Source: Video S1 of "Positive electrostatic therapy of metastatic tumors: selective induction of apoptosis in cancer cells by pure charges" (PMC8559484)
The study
The authors place an electrically insulated metal patch, charged by an electrostatic generator, next to cultured human breast cells or on the skin over mouse tumours, and test what positive electrostatic charge (PEC) does to normal and cancerous cells.

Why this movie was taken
It is part of the 3D culture tests. Spheroids of MDA-MB-231, a triple-negative human breast cancer line, were made in hanging drops (about 100–150 µm) and embedded in collagen. On-screen labels give the cell line and two panels: a) Control (left) and b) PEC Exposure (right). A caption under the right panel says when exposure has been started; the paper says this was 12 h after implantation, and gives 16 nC, 1 kV for the spheroid time-lapse. No fluorescent marker is stated for this movie; the panels look like transmitted light. Frame interval and scale are not given. The edited file has dark faded frames, and a panel may be blank at times.

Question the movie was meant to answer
How do the size and outline of the spheroid, and the cells around it, behave over time with and without exposure to positive charge?

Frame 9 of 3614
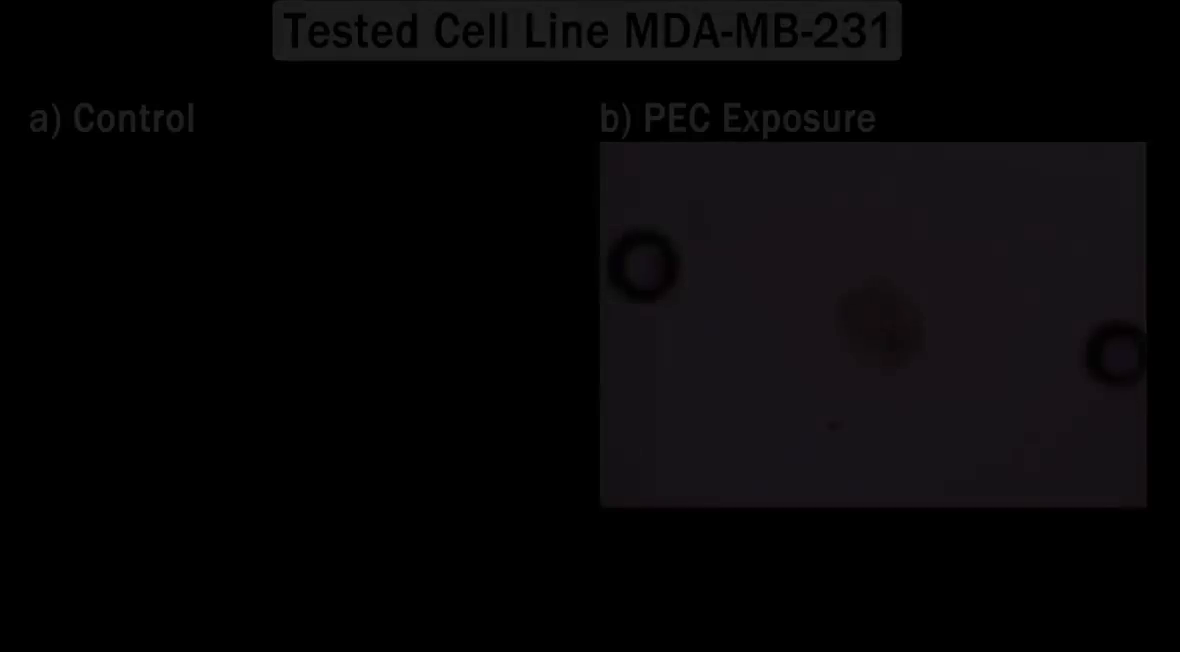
The system is a ball of MDA-MB-231 triple-negative breast cancer cells embedded in collagen, a simple model of a tumour nodule facing stroma. These cells are mesenchymal-like and make little E-cadherin, so in other work their aggregates cohere less tightly than epithelial ones. Their known behaviour in collagen is to grip fibres through integrins, pull with actomyosin, open paths with matrix-degrading proteases such as MT1-MMP, and leave the ball as elongated single cells or loose strands. Spheroid size and outline therefore reflect a balance between cohesion, division, death and escape into the matrix. The experiment asks whether positive charge from a nearby insulated patch shifts that balance relative to an unexposed spheroid.

At this point the cells in the PEC panel are still gathered in one compact, slightly lobed mass, dense enough to absorb and scatter the transmitted light. No protrusions or invading strands are visible around it, although the dim, compressed image could hide thin ones. A small speck nearby could be a stray cell or debris, and the large dark-rimmed rings are probably bubbles, not cells. No exposure caption is shown, so this is probably the pre-exposure baseline. The control panel is blank, so no comparison is possible yet.

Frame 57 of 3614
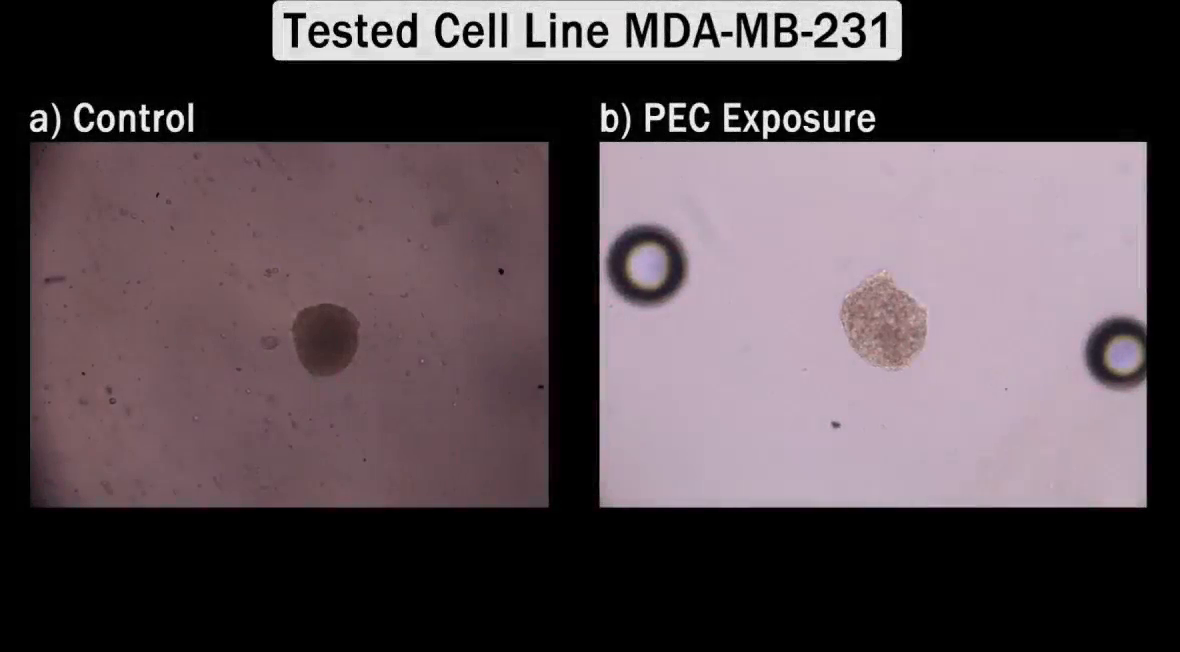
Both spheroids hold together as single closed masses, and neither visibly changes; the apparent brightening is the film fading in. The control, now visible, is a dense ball with a smooth, rounded edge, as expected when surface cells are pulled in by contacts with their neighbours and actomyosin tension. The PEC spheroid is more granular, probably because individual rounded cells scatter light, and one small group of cells forms a blunt peak on its margin. That peak is there as soon as the detail can be seen, so it is more likely an uneven piece of the original aggregate than a newly started invasion.

No strands or elongated cells leave either ball. Small bodies around the control could be loose cells or debris. With no exposure caption yet, these differences are starting conditions, not effects of charge. The control's darker look may partly reflect its dimmer lighting, and without a scale, each spheroid is best compared with its own start.

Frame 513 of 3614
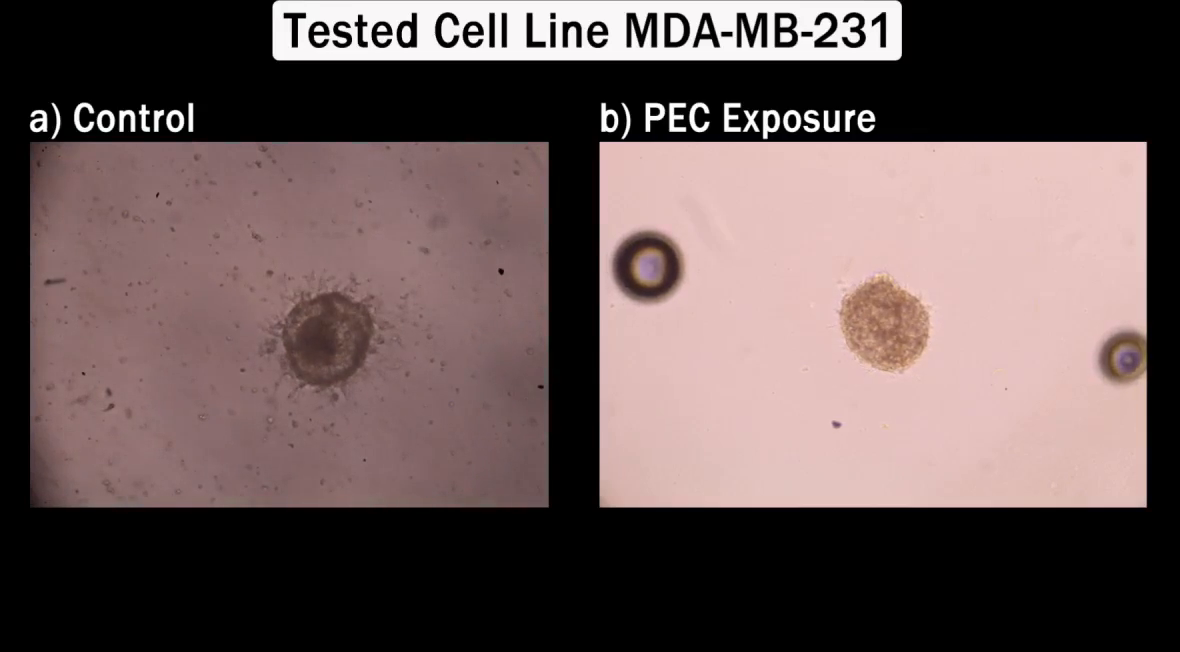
The control spheroid has switched from holding together to invading. Its edge first roughens and widens, then cells or their protrusions reach into the collagen on all sides, and they now form a radial fringe with a few separate bodies beyond it. The spikes probably mark integrin-based grip and pulling along fibres, perhaps with MT1-MMP opening paths; the images cannot separate whole cells from long protrusions. The ball itself is about a third wider, with a paler zone around its dark core. Outer cells loosening and spreading probably explain much of this, since division alone would usually be slower if this is within the first 12 h.

The PEC spheroid lags: it barely widens, and only short, fine projections appear late around its margin. Its original peak becomes less distinct but does not grow into a strand, supporting the earlier reading. No exposure caption has appeared, so this gap is probably not an effect of charge; aggregate compaction, local collagen or unmatched panel timing could explain it.

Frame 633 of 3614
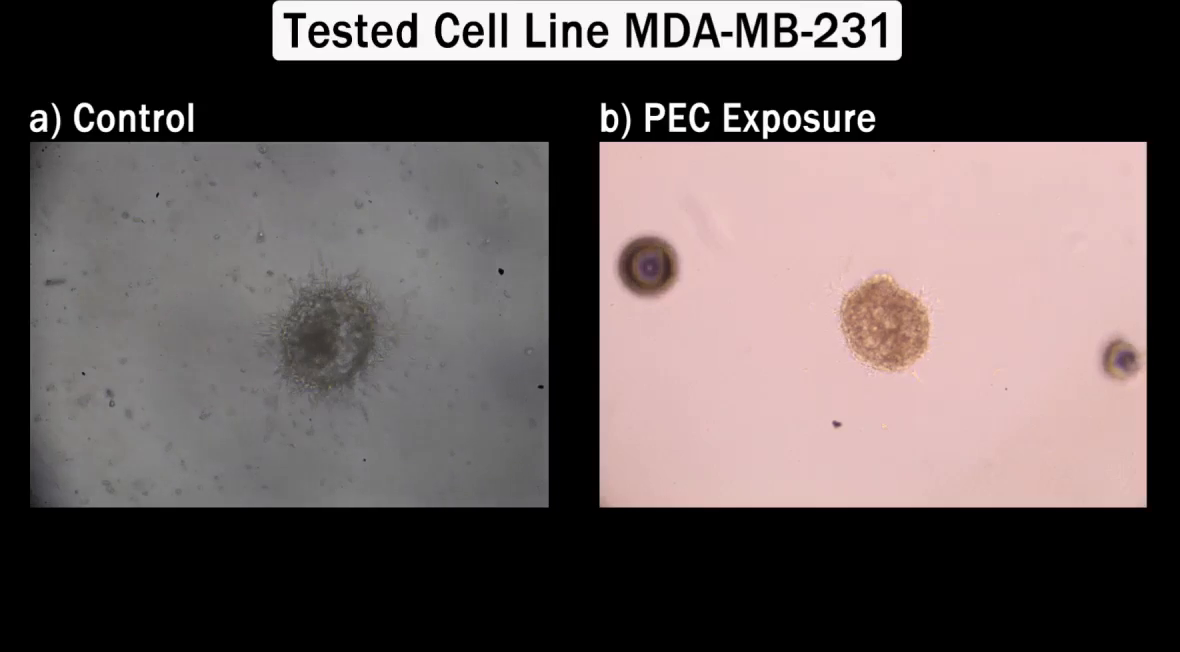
The control cells keep invading without a clear change of pace, but by a different route: the radial strands lengthen and thicken, most clearly along one side, while the ball itself hardly widens. The early loosening of the outer layer has probably given way to elongated cells or protrusions extending along collagen, still anchored to the mass.

The control's sharp dark rim then breaks up abruptly into granular cells with finer, longer fibre-like extensions. This is too sudden for tissue dispersal and is probably a focus shift exposing another level of the same fringe, so it should not be counted as a burst of invasion.

The PEC spheroid stays compact and nearly constant in size, with only sparse, hair-like projections slightly more evident at its margin. Its blunt peak is again distinct, so its earlier fading was probably focal rather than cells rearranging. With no exposure caption yet, its lag still cannot be attributed to charge.

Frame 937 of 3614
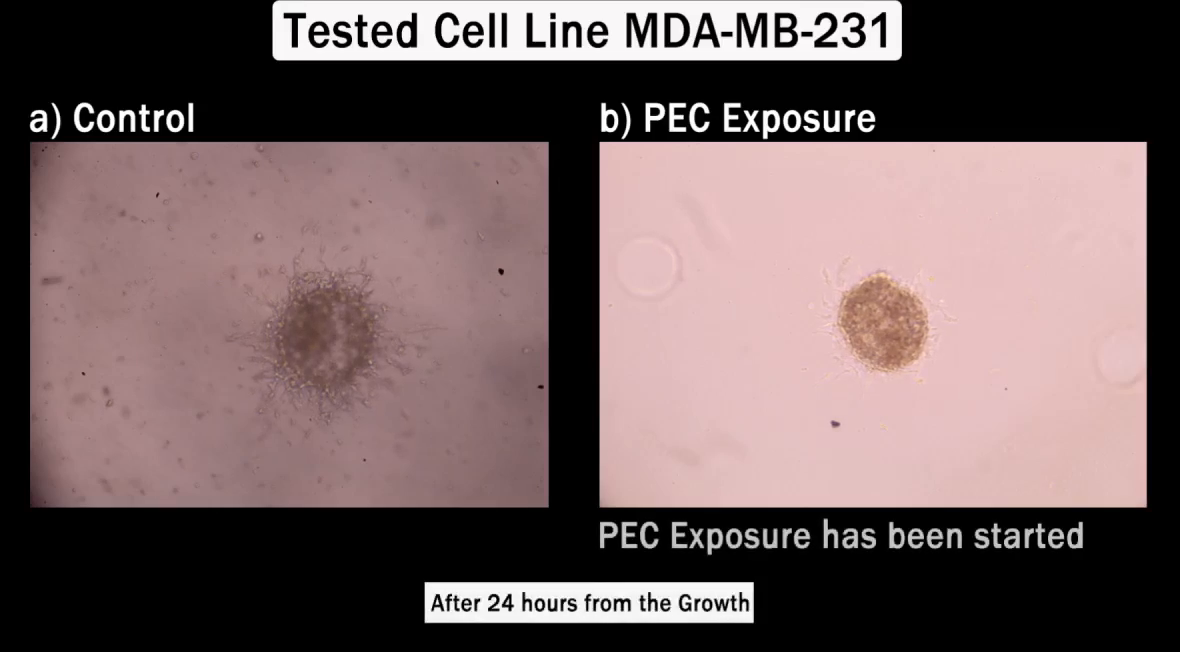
The control cells continue to invade radially. Their fringe advances steadily into the collagen on all sides, as longer, wavier strands with small rounded swellings, while the central mass hardly widens. Cells are probably pulling along fibres by integrin adhesion and actomyosin, with the swellings perhaps cell bodies trailing thin protrusions. Division may feed the ball as cells leave it, but this cannot be seen.

The PEC spheroid is also beginning to invade, but weakly. Fine, short projections and a few small bodies become more evident around its margin, while its size and closed outline stay nearly constant. The dark rings shrink and vanish, leaving pale outlines, as expected of dissolving gas bubbles.

The exposure caption appears only at the end, so this slower invasion predates the charge and is the baseline to judge it against. The label reads 24 hours "from the Growth", not the paper's 12 h after implantation; if both count from embedding, my earlier 12 h limit was too short and division could have contributed more.

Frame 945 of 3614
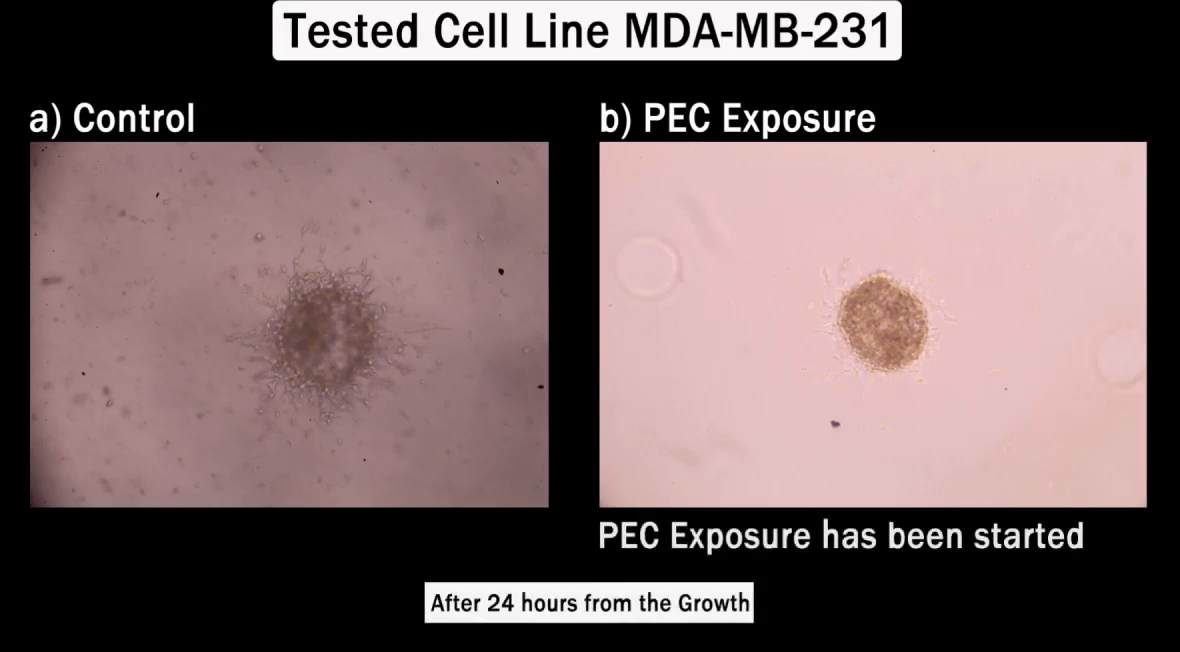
Neither spheroid visibly changes in these few frames, beyond slight shifts in the fine strands that are too small to count as events. The caption is still brightening, so this is effectively the state in which the PEC spheroid enters exposure. Its stable size and outline show only that there is no instant contraction, swelling or break-up. Any effect on migration would probably need longer to show, because cells must remodel their adhesions and actin before strands lengthen or withdraw.

The starting state matters: the PEC spheroid is compact but already invasive. Thin projections cross its margin, and a few slender bodies lie just beyond it, so some may be elongated cells that have already left rather than only the short projections I stressed before. The control starts with a much denser, longer fringe. A charge effect would therefore have to appear as a change in the PEC spheroid's own rate of invasion, not simply as a smaller fringe than the control's.

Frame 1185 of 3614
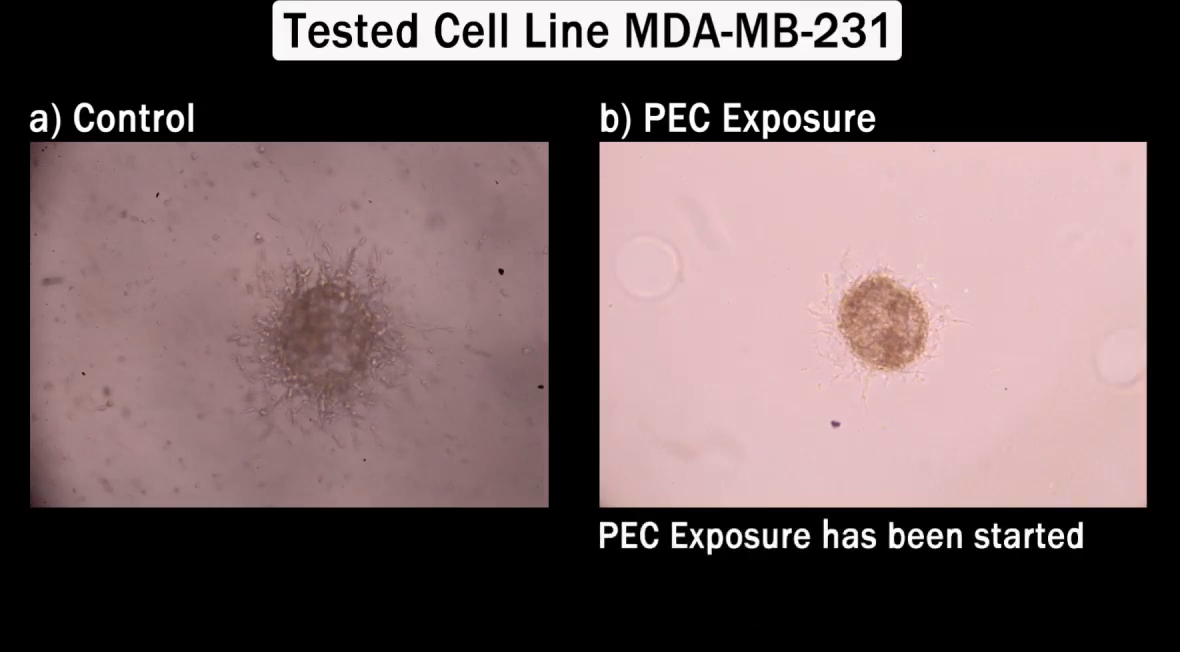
The control cells keep invading, both filling in the existing fringe and carrying its dense edge outward. Strands gradually become more numerous and coarser, most clearly above and to the side facing the PEC panel, and the crowded part of the fringe gains roughly a quarter of the ball's starting radius, although the few farthest tips advance little. More cells are probably leaving the surface, perhaps following collagen already aligned or opened by the first ones. The pale cleft in the core becomes less distinct, which could be cells rearranging or a change in focal level.

The PEC spheroid also continues its slow invasion after exposure is announced. Its size and closed outline hold, but the fine projections lengthen slightly on several sides, and the one below, only short at the caption, becomes a distinct strand. Its cells can therefore still grip and extend into collagen, with no visible withdrawal, shrinkage or disintegration so far. This resembles its weak pre-exposure trend, so a slowing or speeding effect of charge cannot yet be separated from that baseline.

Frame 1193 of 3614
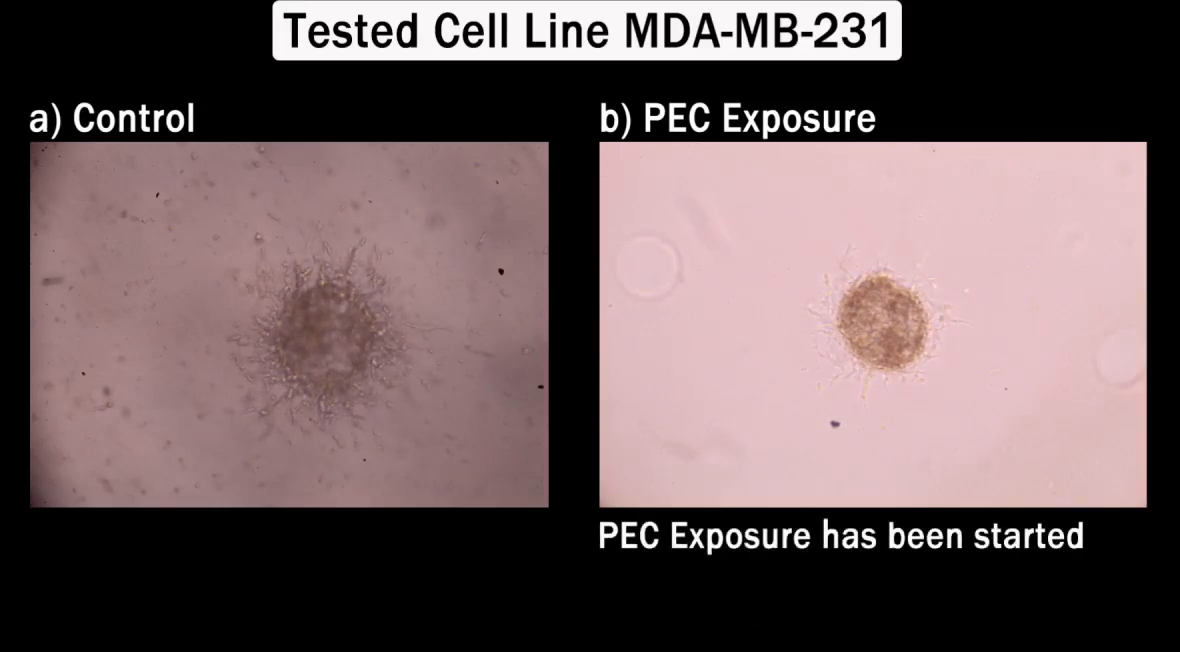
Neither spheroid visibly changes over these few frames. The PEC mass keeps its size and closed outline, and the control keeps its dense fringe; small differences in how sharp individual strands look are no larger than the flicker between frames.

The persistence is still informative. The PEC spheroid's projections, including the longer one below and those on the side facing the control, stay in the same places, so the modest extension noted earlier is real structure rather than noise. Several are kinked or forked, with thicker stretches, as expected if elongated cells are held along collagen fibres by integrin adhesions, although cell bodies cannot be told from protrusions here. The cells at the margin therefore show no sudden retraction, rounding or detachment under the announced exposure. A slower effect on actin turnover, division or survival would not show over so short a stretch, so this neither supports nor excludes an action of charge.

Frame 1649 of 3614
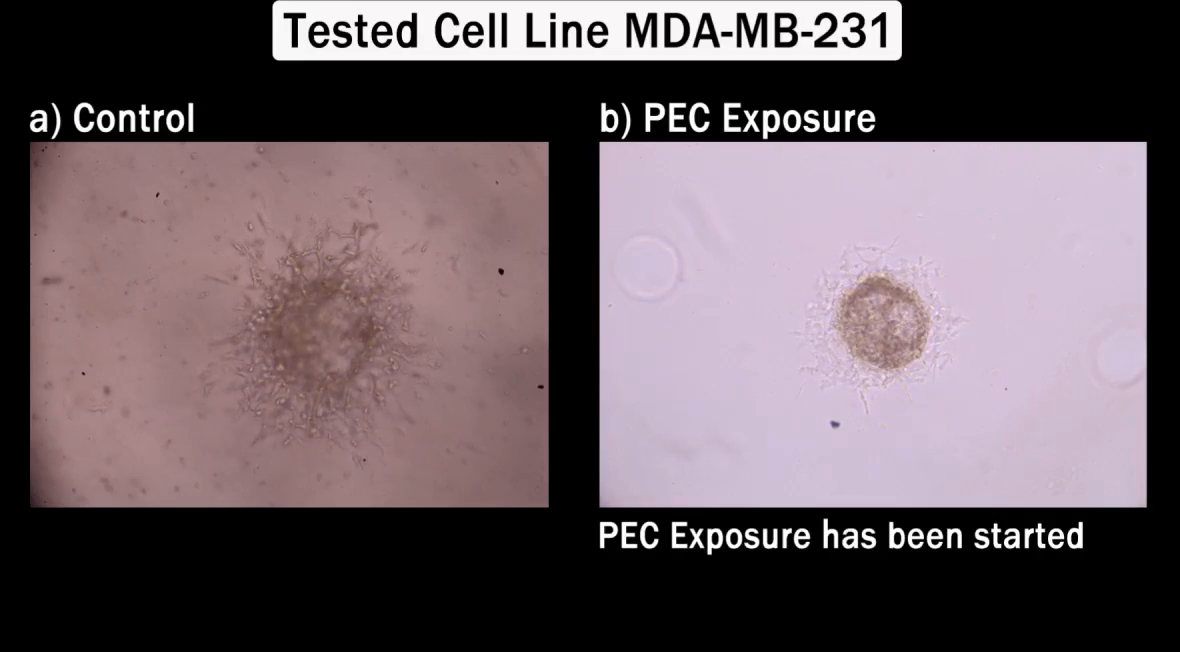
The PEC spheroid's cells keep invading under the announced exposure, now mainly by filling in the fringe. Fine projections multiply gradually into a nearly continuous, interlaced halo, densest above and toward the control. The longer strand below extends slightly early on, then mostly holds its length while becoming more distinct. Adhesion and protrusion therefore still work, and more cells are probably following collagen already gripped or opened by the first. The ball keeps its size and closed outline. Its interior becomes patchily paler, perhaps as cells leave or rearrange, although shifting light and focus could contribute.

The control cells also continue outward and are further along: strands advance above and below, many small rounded bodies fill the fringe, and the core edge blends into it. Those bodies may be cells along the strands, including some rounded for division, but this cannot be distinguished.

The PEC spheroid thus resembles a delayed, finer version of the control's sequence. No arrest or reversal by charge is visible so far.

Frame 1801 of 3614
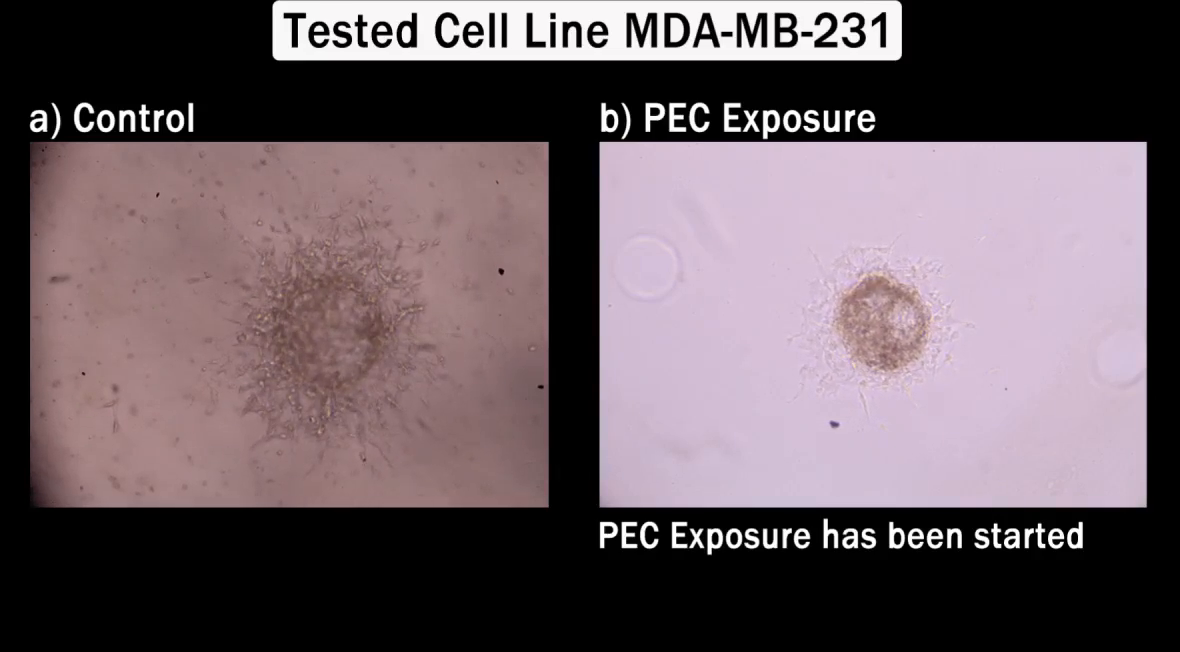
The PEC spheroid's cells keep invading at about the same slow pace as before. The halo widens slightly, a new slender strand reaches out above the ball toward the control, and others lengthen on the lower control-facing side, while the longer strand below keeps its reach but becomes fainter. The ball stays compact and closed, with no shedding or collapse. Protrusion and grip on collagen, probably through integrins, therefore continue under the announced exposure, and no slowing is visible over this stretch.

The control blurs and then returns at another level, so its lost upper strand and newly crisp branches should not be read as retraction and sudden outgrowth. After refocusing, its thick, branched fringe still creeps outward, with cell-like bodies along strands and a few beyond them, as expected if cells continue to disperse. The core's clearer pale centre with a darker rim probably reflects focus too, so it is weak evidence for hollowing or central death.

